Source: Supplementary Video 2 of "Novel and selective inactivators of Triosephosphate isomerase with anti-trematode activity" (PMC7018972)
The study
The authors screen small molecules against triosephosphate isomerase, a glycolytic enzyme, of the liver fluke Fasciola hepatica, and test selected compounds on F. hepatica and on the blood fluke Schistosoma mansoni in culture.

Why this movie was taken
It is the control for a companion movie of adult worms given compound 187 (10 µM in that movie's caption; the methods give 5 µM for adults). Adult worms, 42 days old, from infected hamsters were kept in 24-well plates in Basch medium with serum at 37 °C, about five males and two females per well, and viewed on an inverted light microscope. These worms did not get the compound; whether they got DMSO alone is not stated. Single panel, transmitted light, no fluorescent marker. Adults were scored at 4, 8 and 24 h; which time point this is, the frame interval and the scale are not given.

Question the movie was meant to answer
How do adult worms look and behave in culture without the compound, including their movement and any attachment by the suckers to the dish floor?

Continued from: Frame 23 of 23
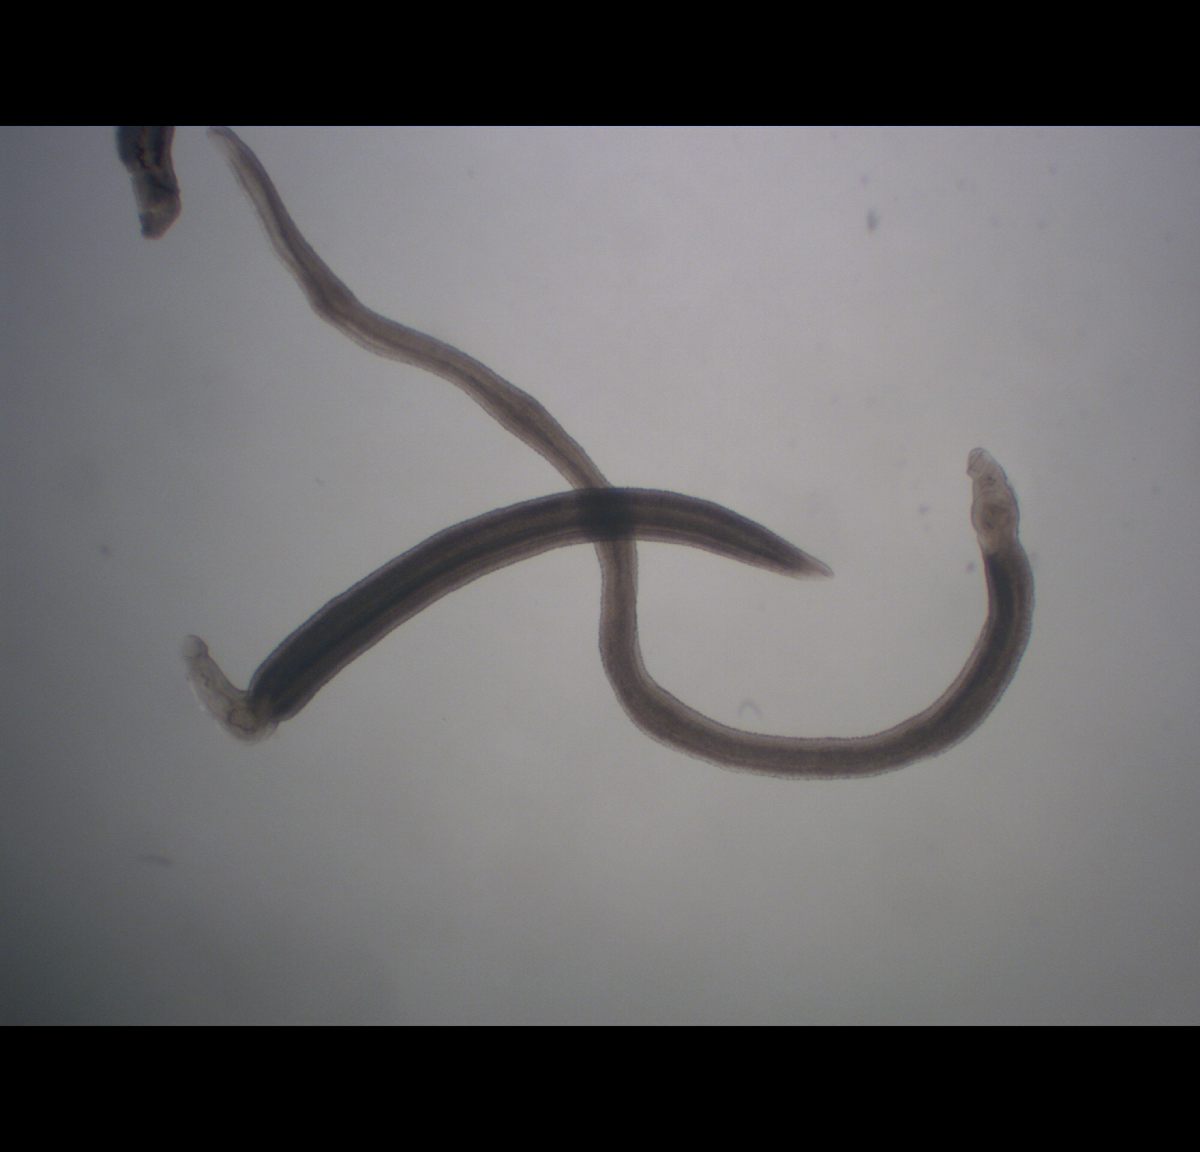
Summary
Adult schistosomes move by squeezing and shortening a soft, volume-conserving body under regional nervous control, and hold on with two suckers. Neither a clock nor a frame interval is given, so times are frame numbers. Two adults, probably unpaired males, begin extended (frame 1). The arc-shaped worm holds its oral sucker almost still in frames 1-4 while its body and ventral sucker move up, and the ventral sucker settles at a new spot by frame 4. The oral sucker lets go by frame 6, and the forebody then searches about that nearly fixed base. Its hindbody coils while lengthening by about a third (to frame 6), then breaks free by frame 16 and opens into a shallow arc that is over a third shorter than at frame 6. That arc is contracted, not relaxed. The second worm's base stays nearly fixed throughout while its oral sucker alternates between searching and holding still. Its hindbody stretches to about 1.8 times its starting length by frame 12 and thins, then mainly bends, folds and twists. Neither worm travels far after frame 2. In other work, adults depend heavily on glycolysis (PMC2862721); energy supply was not measured here.

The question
The movie answers this partly. It clearly shows that untreated adults keep intact, smooth outlines without obvious blebbing at this magnification, and keep bending, lengthening and shortening through frame 23. Attachment is inferred. Near-stationary oral suckers suggest brief holds in the arc-shaped worm (frames 1-4) and possibly the second worm (frames 6-8 and 13-18). Forebodies pivoting about fixed bases (second worm throughout, arc-shaped worm from frame 4), with a flared rim visible at the second worm's base, make ventral-sucker attachment likely. In another study, untreated males stayed attached to the culture plate by the ventral sucker for the first 24 h (PMC4055629). Suction itself is never seen here, and friction could contribute. Only two worms are followed well, probably both males, so female behaviour and variation remain open. With the time point, frame interval and solvent exposure unstated, this movie alone cannot establish a compound effect.

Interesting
First, the two body regions act separately. The second worm's forebody holds nearly still while its hindbody folds (frames 16-17), and the arc-shaped worm shortens its forebody while lengthening its hindbody (frames 2-4). Separately controlled motor circuits could explain this, as could suckers pinning the front. I am confident of the uncoupled movement, less so of its cause. Local neurotransmitter application, or cutting the nerve cords between the regions, with motion tracking on a surface the suckers cannot grip, could test this.

Second, a waist moves tailward in the second worm with thicker tissue behind (frames 4-6), suggesting a peristaltic wave that could aid crawling or, in males, handling a female. Confidence is low, because the later steps (frames 8-16) show crossing body edges and, like the knot (frames 17-21), look more like twists. Side-view or three-dimensional imaging with muscle calcium reporters, if feasible, would separate the two.

Third, the arc-shaped worm appears to hand its grip from the oral to the ventral sucker (frames 1-6) without going on to a second step. Untreated worms may mostly stay anchored and search unless a cue prompts crawling. Confidence is moderate for the handover and low for the reason. Imaging the contact area through the dish floor, with and without flow or a female nearby, would test it.

